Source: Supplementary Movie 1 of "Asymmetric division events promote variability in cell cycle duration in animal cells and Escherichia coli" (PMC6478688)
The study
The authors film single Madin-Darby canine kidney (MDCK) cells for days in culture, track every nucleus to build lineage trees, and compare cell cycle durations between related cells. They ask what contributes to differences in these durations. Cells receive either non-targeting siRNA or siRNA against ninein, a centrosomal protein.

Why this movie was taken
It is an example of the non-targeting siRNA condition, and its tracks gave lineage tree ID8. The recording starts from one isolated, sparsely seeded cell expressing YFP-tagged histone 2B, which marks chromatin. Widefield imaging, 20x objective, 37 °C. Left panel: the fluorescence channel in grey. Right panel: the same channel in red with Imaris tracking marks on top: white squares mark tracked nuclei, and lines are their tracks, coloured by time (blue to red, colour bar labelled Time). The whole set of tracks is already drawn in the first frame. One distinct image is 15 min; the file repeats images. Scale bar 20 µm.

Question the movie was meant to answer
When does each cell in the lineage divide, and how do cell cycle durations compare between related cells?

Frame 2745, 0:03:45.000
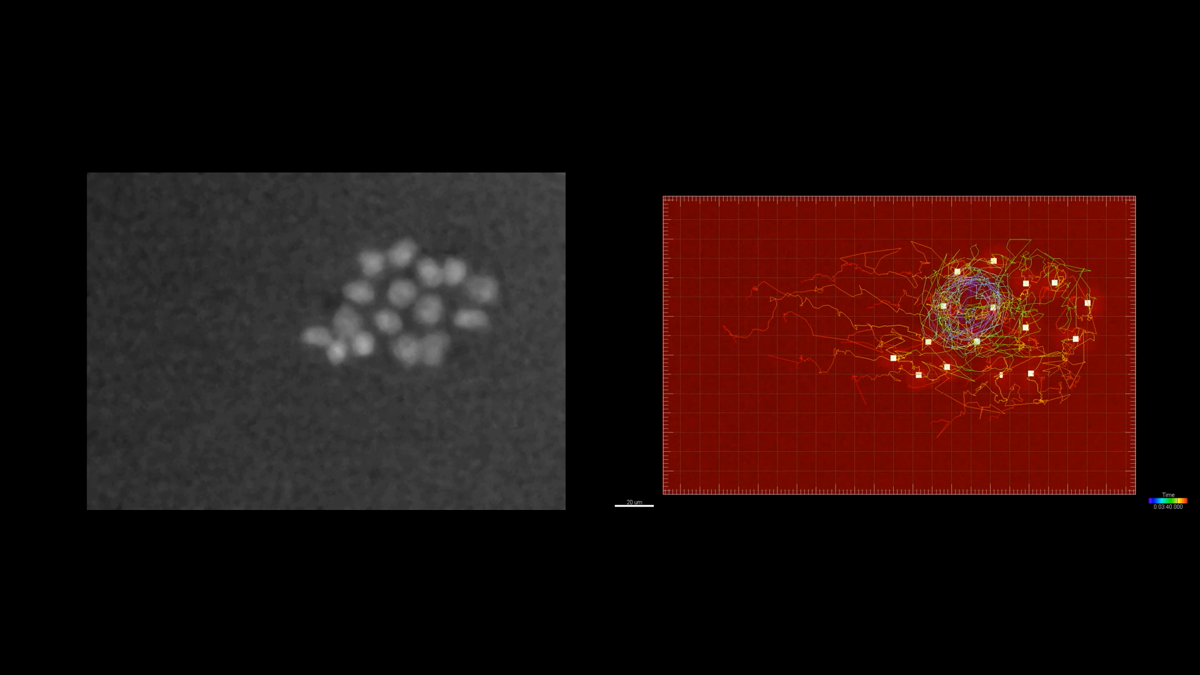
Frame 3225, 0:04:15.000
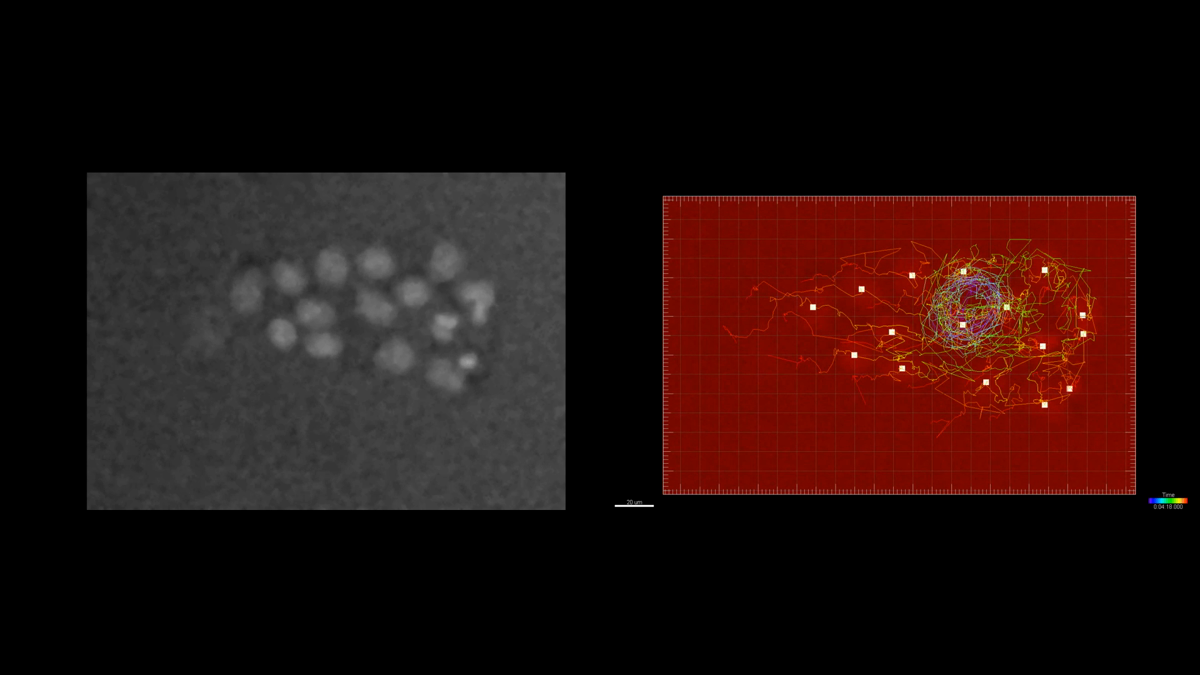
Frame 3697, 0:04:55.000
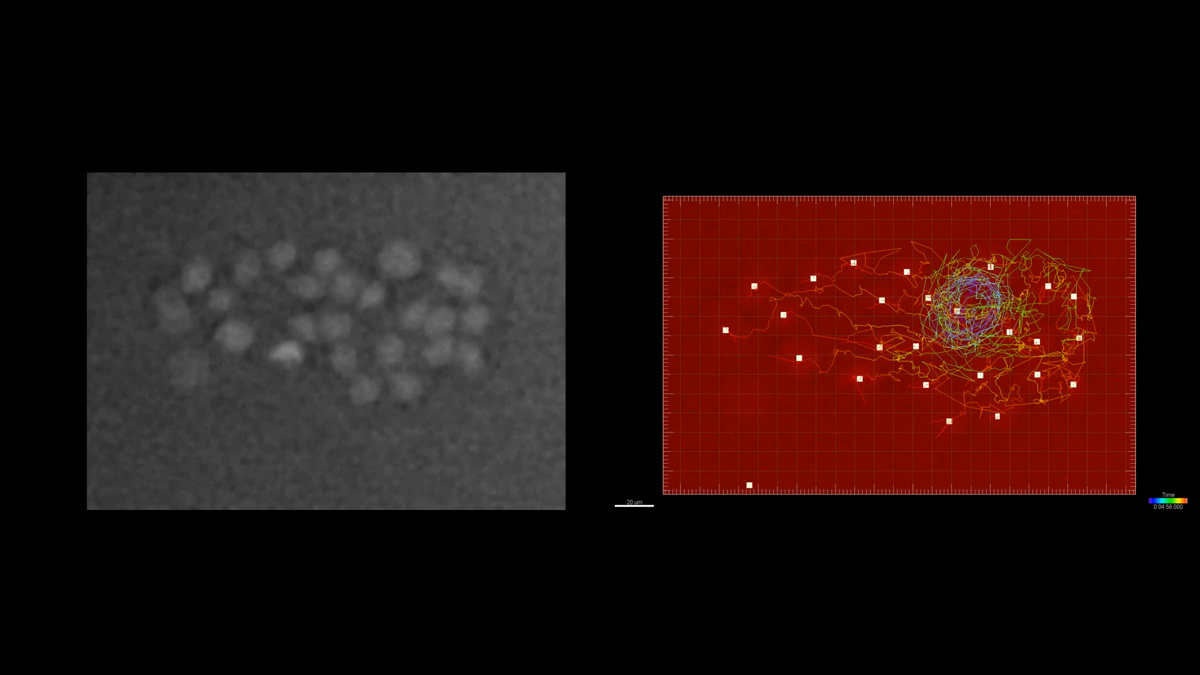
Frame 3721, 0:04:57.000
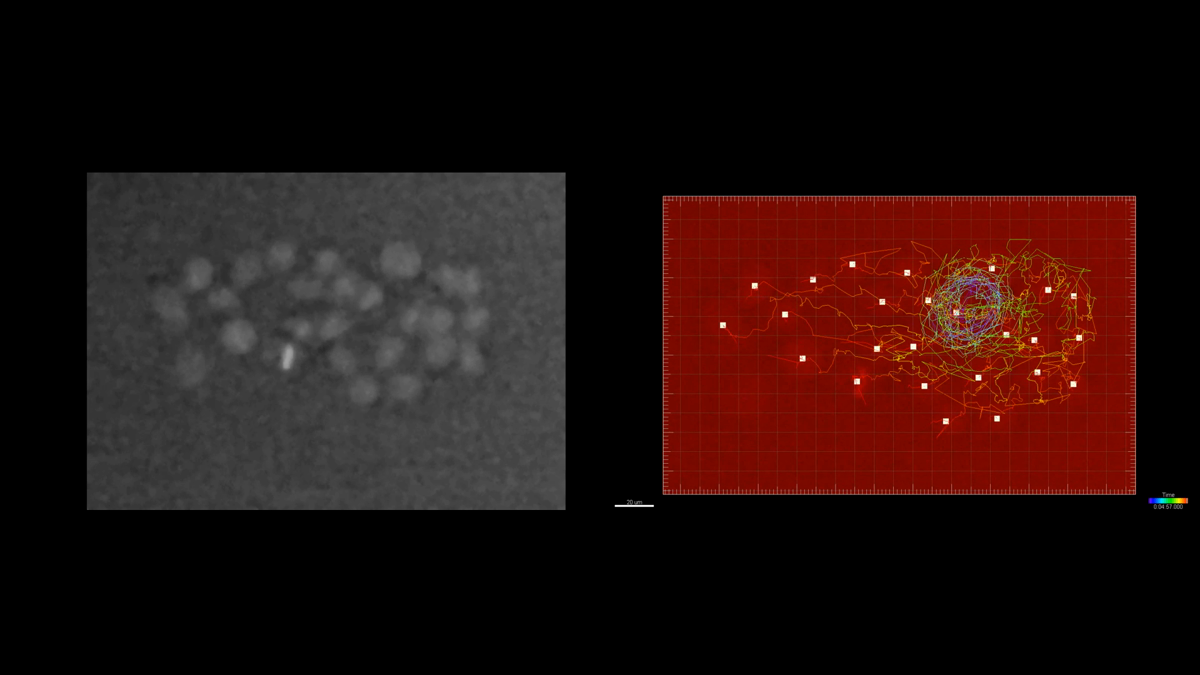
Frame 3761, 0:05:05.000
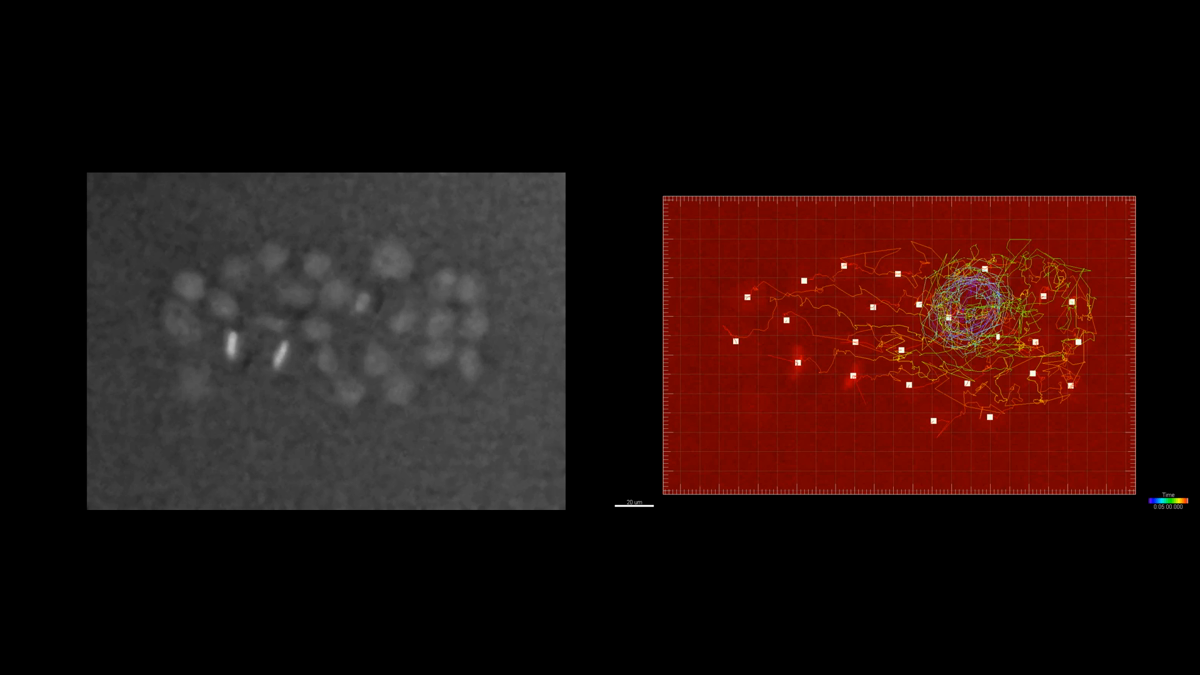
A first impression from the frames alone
Shortest-cycle mother yields the two slowest daughters, one of which keeps enlarging without dividing. Seen in tracking by eye: the mother took about 12.25 h, the shortest of her generation; one daughter divided after about 24 h and the other is undivided at about 27 h. The undivided nucleus grows visibly larger than any neighbour between about frames 3223 and 3761. Known: in some mammalian cells, cells born small lengthen their cycle. Inference: a compensating mother-daughter relation, or incomplete replication or damage passed to both sisters, could produce correlated slowness. The enlarging nucleus might be in G2 arrest, re-replicating, or only very flat.

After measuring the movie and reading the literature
Undivided sister of a slow-dividing cell keeps enlarging
In one growing colony of dog kidney cells, a quickly dividing mother had two slow daughters, one still undivided with a very large nucleus at the end, but four of the six slowest cells came from slower mothers, so this single case gives no support for short mothers causing slow daughters.

First, what could not be tested: DNA content and cell cycle phase have no marker here, several slow cells are cut off by the end of filming, and the second movie's last generation is under 19 h old. The case rests on one short mother in one tree.

The first reader saw a mother with the shortest cycle of her generation give two slow daughters, one dividing at about 24 h and the other enlarging without dividing. The cells are real and correctly paired: plate orientation and the authors' drawn tracks agree, although a neighbour divides in the same image. The mother's cycle is 12.25 h, probably the shortest of eight, traced through a saturated pile-up. The central daughter reaches anaphase at 24.0 h, including about 2.75 h of mitosis. The other is undivided at 27 h or more, the longest of the 16.

They are not the two slowest. Six of 16 daughters reach 24 h or more, and four of those six have mothers of at least 14.25 h. Two edge sisters are undivided at 24.75 h, beyond the central daughter. Two of eight mothers had both daughters this slow, so the shortest mother being among them is about a one-in-four chance.

The nucleus does enlarge, doubling in area, and at the end exceeds the final sizes of the 13 other nuclei measured. One dim edge nucleus came close, 1027 against 1032 pixels, earlier in its life. The large nucleus grew at the rate of its sister, matched her at age 20 h, and stood out after its neighbours divided. Its total histone signal is close to that of cells about to divide, which argues against extra replication without excluding it. Both sisters were at the small end at 8 h, but three other cells were as small or smaller.

What goes against the ordinary reading: the longest age in the tree, the central daughter's long mitosis, and the short mother herself. Their causes are untested. Another cell in the colony also held a plate for about 2 h.

The paper's pooled data show weakly positive mother-daughter and strong sister correlation, and its few short-class mothers gave no long-class daughters in either condition. This lineage's plotted range, about 12.3 to 24.3 h, fits these measurements and leaves out undivided cells. The authors said cell size could not be studied with these data. Long-growing nuclei with inherited duration are known in stem-cell colonies, as are antagonistic inheritance of size and speed and paired sister arrest. I judge this ordinary variation, one anecdote.

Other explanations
1. Mother-daughter compensation, where a short mother gives small, slow daughters (about 7%). For: mother probably shortest of 8, both daughters slow; L and B are among the smaller nuclei at 8 h of age (489 and 513 px; others 469-775). Against: cells 195, 7 and 251 were as small or smaller; 4 of 6 slow daughters had slower mothers; pooled mother-daughter correlation is positive (n=367), and S-class mothers gave 0/0 twice and L/0 never (only 2 such divisions, so weak).

2. Replication damage or incomplete replication passed to both sisters (about 8%). For: both slow, and B's mitosis lasts about 2.75 h against the paper's median of about 20 min. Against: no damage marker; B's interphase is shorter than 195's; the mother of 335/355 also holds a plate for about 2 h, so slow metaphase is not special to this family.

3. Re-replication or polyploidy in L (about 3%). Against: integrated H2B not raised. H2B-YFP bleaches and is an imperfect DNA measure, so weakened, not excluded.

4. G2 arrest or quiescence in L: cannot tell without a phase reporter; compatible with the best explanation.

5. Tracking error: sisterhood under 5%; mother's birth about 15%.

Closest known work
Nearest: PMC11230432 (opened, passages). In hiPS colonies nuclei starting small grow for longer, growth duration is inherited, and about 3.5% have dramatically longer growth phases. Same: a nucleus that grows for unusually long, and related cells sharing duration. Differs: 3D volume, hiPS cells. What is left as new here is only one MDCK example.
PMC6478688 (source, opened): same lineage in pooled statistics; not this cell, not nuclear size.
PMC7018508 (opened, passages): inherited size and cycle speed act antagonistically, so mother and daughters can differ while sisters agree; warns of censoring bias. Different cells.
PMC5364389 (opened, passages): p21 after S-phase damage in the mother gives correlated sister arrest (both arrest in 16% of RPE1 mitoses). Possible mechanism; no marker here.
PMC9708068 (abstract only): sisters in organoids jointly stop or continue proliferating.
PMC4946878 (abstract only): prolonged mitosis leads to arrest. L's mother divided promptly, so it does not fit.

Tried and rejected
Swapped sisters at the double anaphase (t193): rejected by plate geometry and drawn tracks. Unusually small birth size: L and B are at the small end but cells 195, 7 and 251 are as small or smaller. Raised H2B content: not found; the same measure does see the halving at division (about 40k to 19k in cells 51, 52, 220). Faster growth of L: slope ordinary. Long maternal mitosis: L's mother took about 30 min (t191-193); the 2 h plate belongs to the mother of 335/355. Movie 2: too short after the last generation. The automatic linker mixed labels 7, 251, 335 and 355 at t205-213; corrected by eye on single frames. Areas of dim edge nuclei such as 335 are noisy.

